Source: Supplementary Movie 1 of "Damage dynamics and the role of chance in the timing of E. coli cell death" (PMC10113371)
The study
The authors load genetically identical E. coli from an exponentially growing culture into a "mother machine", a row of dead-end microchannels (6 µm long, about 1.1 µm wide and high) opening onto a main flow channel. They feed carbon-free M9 medium with propidium iodide (PI) at 37 °C and follow membrane integrity and time of death cell by cell.

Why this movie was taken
It shows the raw data from one imaging position, as a single panel. Each frame is a pseudo-colour merge of CFP and PI fluorescence. CFP is expressed constitutively and marks the cell body; PI cannot cross an intact membrane and fluoresces only once bound to DNA. From the frames, CFP appears to be blue and PI red, but no key is given. The strain is not stated for this movie; probably wild-type MG1655 with CFP. Images were taken hourly for up to 120 h; the file has 119 frames, so probably about 1 h per frame. No clock or scale bar.

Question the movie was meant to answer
Does PI signal change in individual starved cells over time, and if so when and where is it located?

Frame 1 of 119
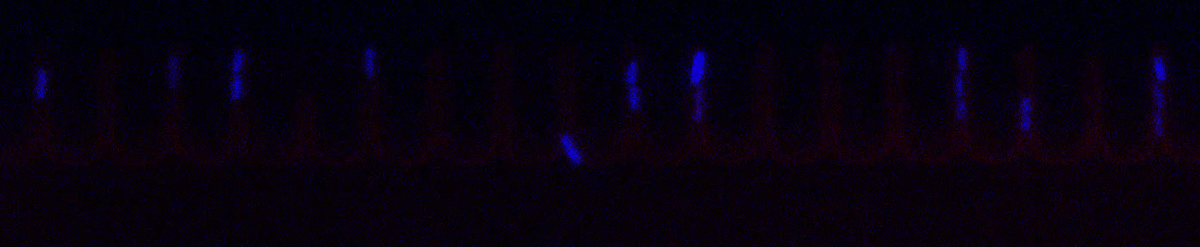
Each E. coli cell here is sealed by an inner membrane, which it must keep energised to hold its ion gradients, turgor and cytoplasmic contents. Growing cells pay for this by respiring a carbon source. Carbon-free medium removes that income, so survival should depend on internal reserves, recycling of the cell's own macromolecules and perhaps scraps released by dying neighbours, though diffusion into the flow channel should carry much of that away. The experiment asks when each cell's barrier fails: PI should then reach the nucleoid and brighten on DNA, while a large enough breach would also let cytosolic CFP escape.

For now the barriers appear intact. About ten channels hold CFP-filled cells, singly or in short files of two or three, and one cell lies obliquely at a channel mouth. None shows PI signal above background. In the close-up, the three cells in one channel and the one or two in the next retain CFP along their bodies without a PI-stained nucleoid. The faint PI haze also fills empty channels, so it probably comes from unbound dye in the medium. CFP brightness differs between these genetically identical cells, probably reflecting differences in expression or cell size, with focus also contributing. One frame cannot show their metabolic state.

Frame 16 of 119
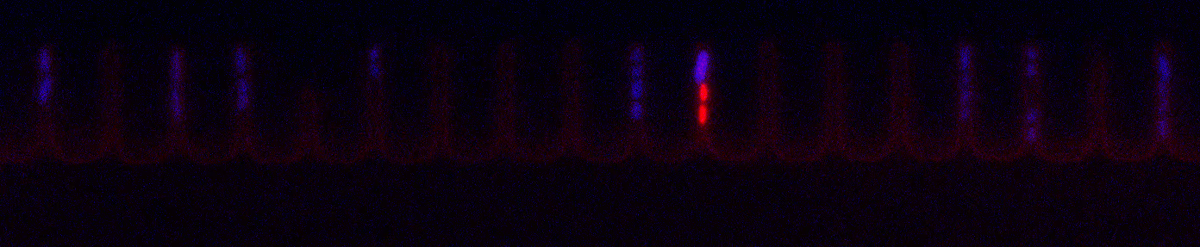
Starvation first shows as division without supplied carbon, and then as the first membrane failure. In at least five files cells split between about frames 2 and 12: single cells become two, and pairs become four. File length changes little in some and grows by about a third in others, which fits largely reductive division, as carbon-starved E. coli do in other microfluidic work (PMC13639054). One file is different: its single cell divides and the pair roughly doubles in length by frame 16, so some growth probably continues on reserves or trace carbon. The cell at the channel mouth also appears to split, and both parts are gone by frame 9, probably flushed out.

The membrane fails in the lower cell or pair of sister cells beneath the brightest cell, in two stages. PI rises faintly along the CFP-filled bodies from about frame 8 to 14, suggesting slow dye leakage while CFP is held. Between frames 14 and 15, about an hour, PI jumps about fourfold into two compact bodies, probably nucleoids, and CFP all but disappears. The inner membrane has probably ruptured, letting PI in and protein out. The adjoining bright cell shows a weaker PI rise but keeps its CFP, so it has not crossed that threshold.

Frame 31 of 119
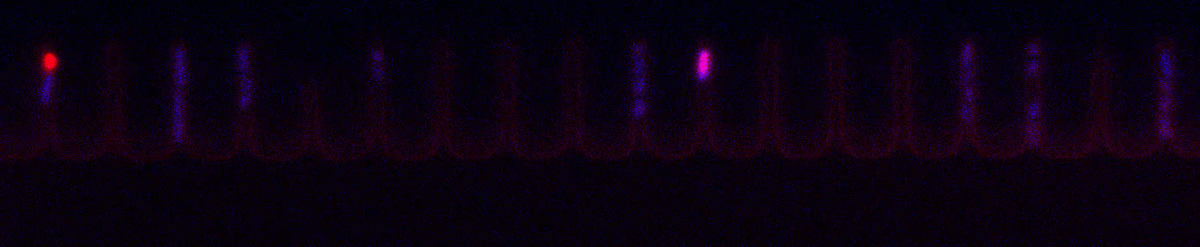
Membrane failure is taking two different courses. The bright cell beside the earlier casualties leaks slowly: PI climbs steadily over about 15 hours and then levels off, strongest along the middle of the body, probably on the nucleoid, while CFP falls only slightly and extends beyond the PI at the lower end. A defect probably passes small PI molecules but holds back CFP, a protein of roughly 27 kDa. This supports a leaky stage before rupture, though PI alone cannot say whether this cell is already dead.

The upper cell at the far end of the row fails abruptly. It still holds CFP with only a faint PI tint at frame 27; at frame 28 PI fills one compact body and CFP is gone, suggesting rupture within about an hour. Its lower neighbour keeps CFP, so death is not simply shared along a channel.

In the two-cell file nearby, the mouth-side cell keeps elongating toward the channel mouth, so some cells still build envelope a day into starvation, probably on reserves or trace carbon.

The two ruptured bodies left their channel by frame 18; PI-stained material then seen near a channel mouth downstream may be their remains, and is gone by frame 29. Most other cells still hold CFP without a PI surge.

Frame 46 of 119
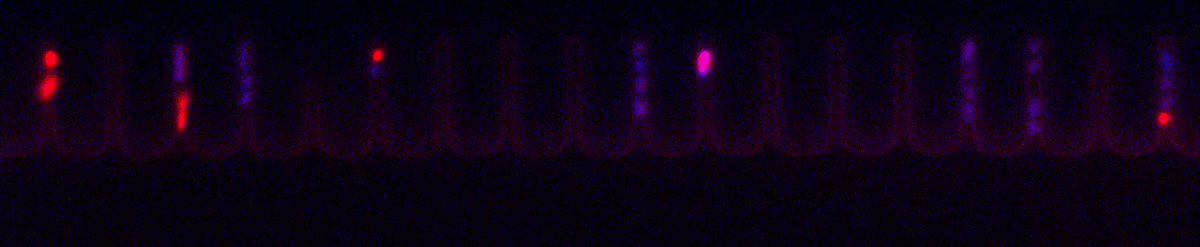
Four more cells lose their barrier within about four hours, then failures pause, and each remains a cell-by-cell event. In two channels the cell nearest the mouth lights up with PI and loses CFP between frames 35 and 36, about an hour with little warning, while the cells above keep their CFP. Between 38 and 39 a compact PI body appears just as abruptly at the closed end of another channel, with CFP left just below, probably in its sister from the early division. Failure therefore strikes at both ends of the channels.

The fourth case is the neighbour of the cell that ruptured at frame 28. It outlasts that cell by about ten hours. Its PI creeps up while CFP stays high, then jumps between frames 37 and 38, with CFP gone by 39. That repeats the leak-then-rupture sequence seen earlier, and the delay argues against immediate spread of death. In the other three, any leaky stage was too brief for hourly images to catch.

After rupture, PI-stained DNA stays put, probably held by the residual envelope. The slow leaker still retains most of its CFP. The surviving cells show only a slight PI tint, a little above that of empty channels. No new rupture appears after frame 39.

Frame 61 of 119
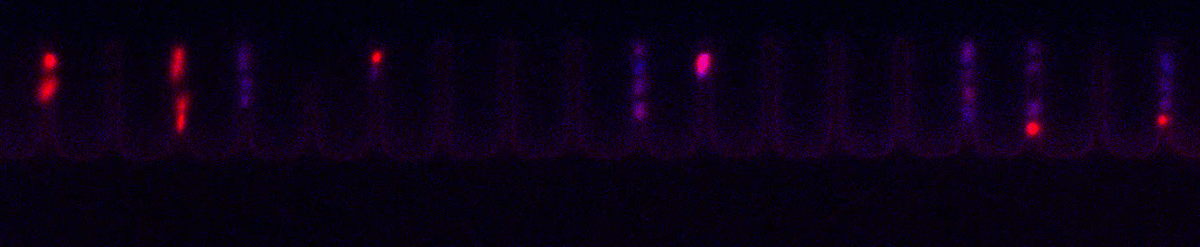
Two more cells lose their barrier, and in both PI enters before CFP escapes. In the channel where the mouth cell ruptured at frame 36, the surviving upper cell takes up PI gradually, more than doubling by frame 59, while holding most of its CFP; between 60 and 61 the CFP drops abruptly to near zero. It outlasts its neighbour by roughly a day, further evidence against immediate spread of death. Another channel's mouth cell moves faster: no clear PI rise at 53, a modest one at 56, bright PI with some CFP from 57 to 59, and almost only PI by 60. A small defect probably admits the dye first, then widens or gives way enough to release protein, at a pace that varies between cells.

The long-lived slow leaker keeps its PI level while its CFP fades steadily, without a step, so protein probably seeps out or is broken down behind a barrier that never fully ruptures. The mouth-side cell beside it shows a weak PI rise but keeps CFP, perhaps an early leak. Two ruptures in this interval, against four in the last, give no sign of a steadily rising failure rate.

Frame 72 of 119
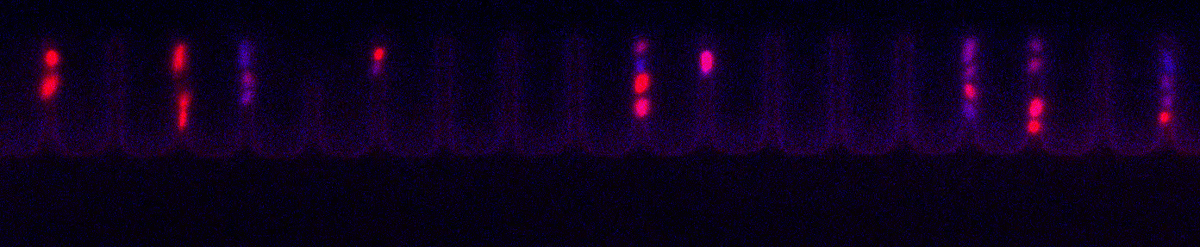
The surviving population reaches a shared turning point: in most bodies PI uptake steepens between about frames 58 and 71. Of seventeen that still hold most of their CFP, about six have a clear PI rise at frame 60 and about fifteen by 72, while long-dead bodies and empty channels do not brighten, so this is not merely brighter display. Common exhaustion of reserves could weaken barriers together; accumulated light, dye exposure or a change in the device could also do so.

Within that shared trend, one cell ruptures. In the four-body channel beside the slow leaker, the third body from the closed end brightens from frame 63, becomes PI-bright at 66 and loses its CFP by 67. The mouth-side body, tinted earlier, takes up PI more slowly through 72 and keeps much of its CFP, so leaking first does not mean rupturing first. These two are probably sisters from the early division. Their different CFP loss suggests separate cytoplasms. The body just above them remains CFP-rich and PI-poor despite touching a ruptured cell.

Elsewhere, a cell next to a dead mouth cell becomes PI-bright between 67 and 70 but keeps over half its CFP. Another, mid-file, accumulates PI in a compact spot, probably its nucleoid, while its CFP stays.

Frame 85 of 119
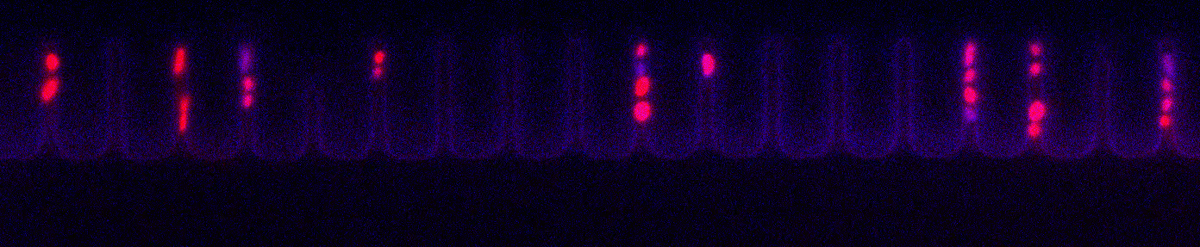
The remaining cells now take up PI over ten hours or more, and none of them loses its CFP abruptly. In the file holding the mid-file leaker, the body above it builds up a compact PI spot by frames 79-81 and becomes PI-bright by 85, and the longer body at the closed end rises in step with it, looking less stained only because it holds more CFP. The mouth-side cell touches the same leaker yet is slower: its PI roughly doubles between 72 and 85 but is still about half that of the others, again arguing against simple contact spread. The last step is exaggerated because frame 85 is brighter overall, but the earlier rise is gradual, while long-dead neighbours change little.

The same drift appears in the two upper bodies of the next file, the topmost body of the file beside the first slow leaker, and mid-file cells elsewhere. The earlier weak tints were therefore probably genuine leakage, at least in these cells. Dwindling energy for membrane repair could let small defects accumulate, with PI binding mainly the nucleoid. CFP begins to fade in most of these bodies only as PI climbs, which fits slow protein loss or breakdown after the dye has entered; a protein-sized breach does not come at once.

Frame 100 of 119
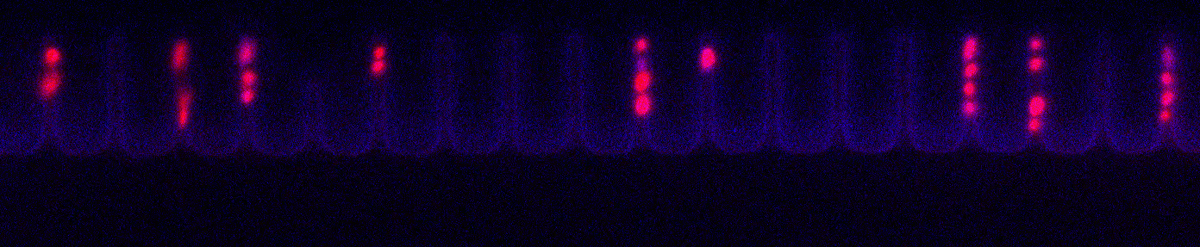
Slow leakage now reaches the last holdouts. The mouth-side cell below the mid-file leaker continues its unbroken climb: its PI rises by more than half between frames 85 and 100 while its CFP falls only a little, and it is clearly PI-bright by 100. Its residual CFP suggests a defect that admits dye before releasing most protein. It trailed its PI-bright neighbours by ten hours or more, so contact did not bring prompt failure. In the three-body file near the other end of the row, the cell at the closed end also drifts from CFP-dominated to PI-rich, without a sudden step.

A few cells lag. In the file beside the first slow leaker, the second body from the closed end still has the weakest PI in its file, but a faint PI focus of its own now rises above the glow of its stained neighbours, so it too is probably leaking. The closed-end cell of the last file has only moderate PI. Genetically identical cells thus still differ in barrier lifetime, though more by degree than by whether they leak at all.

Some long-dead bodies near the row's start look dimmer and more diffuse by 97-100. Bodies across the whole row broaden at the same time, so this is probably focus; it is no evidence of DNA dispersal.

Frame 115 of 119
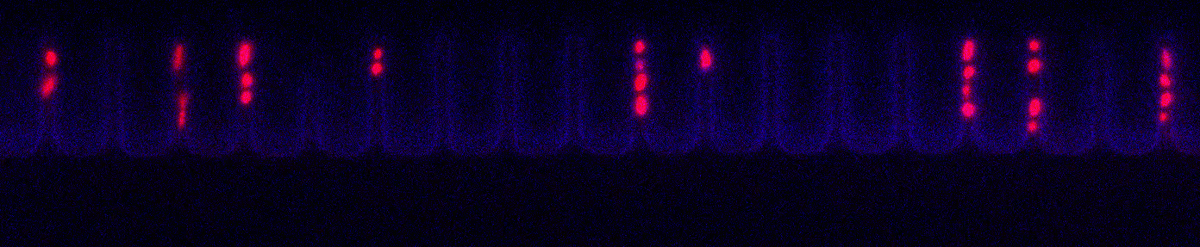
The population has almost exhausted its intact barriers, and the late leakers are finishing the slow course. The mouth-side cell below the mid-file leaker and the closed-end cell of the three-body file both shift from mixed CFP and PI to PI-dominated over roughly ten hours, without a sudden step. Their defects have probably widened enough for CFP to seep out, although breakdown and bleaching could contribute. The closed-end cell of the last file, lagging at 100, also becomes PI-rich by 115, with some CFP left at its upper end. The second body beside the first slow leaker is still small and keeps more of its CFP than its neighbours, but its PI has risen by about half since frame 100 into a compact spot, so it is a late leaker, no longer a sealed holdout.

The long-dead bodies near the row's start are compact again from frame 105, and the earliest of them still holds bright PI-stained DNA more than three days after rupture. The mid-file leaker's body shrinks and loses about a quarter of its PI, and several early-dead mouth cells dim too. DNA degradation or compaction is possible, but the dye haze in empty channels also weakens, so bleaching or less dye could explain part of it.

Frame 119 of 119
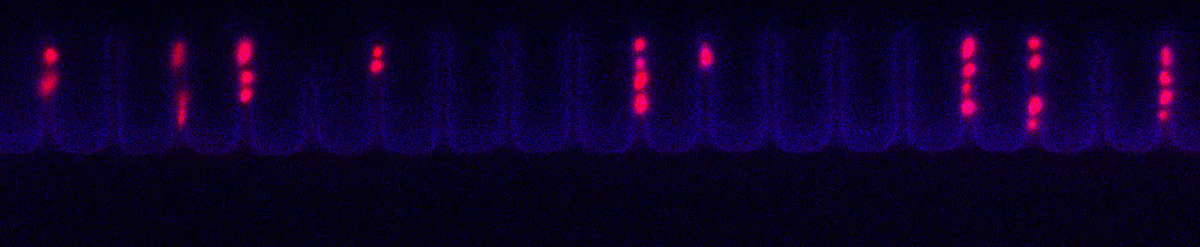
The population has nearly reached a plateau: PI in most bodies is level over these last four or so hours, no cell loses CFP abruptly, and the stained DNA stays compact and in place. Bodies across the row blur slightly between 115 and 119, and the long-dead ones near the row's start look dimmest, so this is probably focus and not DNA loss.

The small second body beside the first slow leaker is the exception. Its compact PI spot is still brightening a little and it keeps more CFP than its neighbours, so it is probably the last leaker to finish. Its viability cannot be read from this signal.

Across the movie, PI accumulates mainly in compact, probably nucleoid-bound spots, from about frame 8 to the end. Nine cases lose CFP abruptly, scattered between frames 15 and 67. The other eighteen bodies leak slowly, and in most of those PI uptake steepens together around frames 58-71. Identical genotype and shared starvation thus leave early ruptures scattered in time, yet most survivors weaken nearly in step.

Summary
Each starved E. coli cell lives as long as it can maintain its inner membrane, presumably on internal reserves because no carbon is supplied. At the start, every cell held CFP and excluded PI. In the first dozen hours cells in at least five files divided, mostly with little growth, which fits reductive division; one file also kept elongating for about 30 hours. At about one hour per frame, the first rupture came at frame 15. Scattered failures followed at frames 28, 36 (two cells), 38-39, 39, 60, 61 and 65-67. In each, PI-stained DNA lit up and CFP dropped to near zero within one to three hours, often beside a sealed neighbour. One cell instead leaked from about frame 8 and held some CFP for days. Between about frames 58 and 71, PI uptake steepened in most survivors; it then rose over ten hours or more while CFP faded slowly, and by frame 115 nearly all were PI-rich. The last frames are close to a plateau. Many cells admit the small dye before releasing protein; early ruptures strike cell by cell, while the later leaks are partly synchronous.

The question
Yes: PI rises in individual cells at very different times. A faint rise begins around frame 8, the first bright cells appear at 15, and others follow beyond 100 (compare frames 1, 31, 72, 100 and 119). Lasting signal concentrates in compact bodies where a CFP-filled cell had been, and stays there. In the cells compared, PI covers half to nine-tenths of the length CFP filled before rupture, or still fills in the slow leaker, consistent with nucleoid DNA. That differs from biofilms, where extracellular nucleic acids can give PI signal around living cells (PMC6482146). The movie answers "whether" and "when" clearly, at hourly resolution. It answers "where" partly: no separate DNA marker confirms the nucleoid, and rupture removes CFP as a body outline. CFP display scaling appears to rise over the movie and PI brightness flickers between frames, so intensities are approximate. PI entry shows permeability, not the exact moment of death.

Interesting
First, dye leads CFP loss by hours in five of the nine abrupt failures; in the other four, both change within one frame. In the slow leakers CFP fades over days, and mainly after PI has entered, so bleaching alone is unlikely. This could reflect defects that begin small and widen, or lowered PI exclusion as membrane potential falls. I am fairly confident of the order in the leaking cells, but not the cause. PI-permeable membranes can be repaired in Shewanella (PMC4685271). Adding a membrane-potential dye and fluorescent proteins of different sizes, then refeeding PI-tinted cells, would show whether leakage is reversible here.

Second, abrupt ruptures occur only up to frame 67, and eighteen other bodies never rupture abruptly; most of these turn upward together around frames 58-71. Perhaps early deaths reflect local wall or osmotic failure, and the later wave a shared exhaustion of energy. In other work, envelope integrity and the cost of ion homeostasis limit survival in carbon starvation (PMC9728487). Accumulated light is a rival: illumination raised mortality after 60 h of starvation in a microfluidic study, though with more frequent imaging (PMC13639054). Confidence is low from one position. Varying osmolarity, imaging interval and PI timing across many positions would test this.

Third, neighbours often outlive a ruptured cell by ten hours to several days. Prompt contact killing is therefore unlikely here. In batch culture, starving E. coli live on nutrients from dead cells (PMC7273699); whether enough stays in these flow-washed channels is a guess. Compare the survival of solitary cells, cells beside corpses and cells beside live neighbours, at different flow rates.

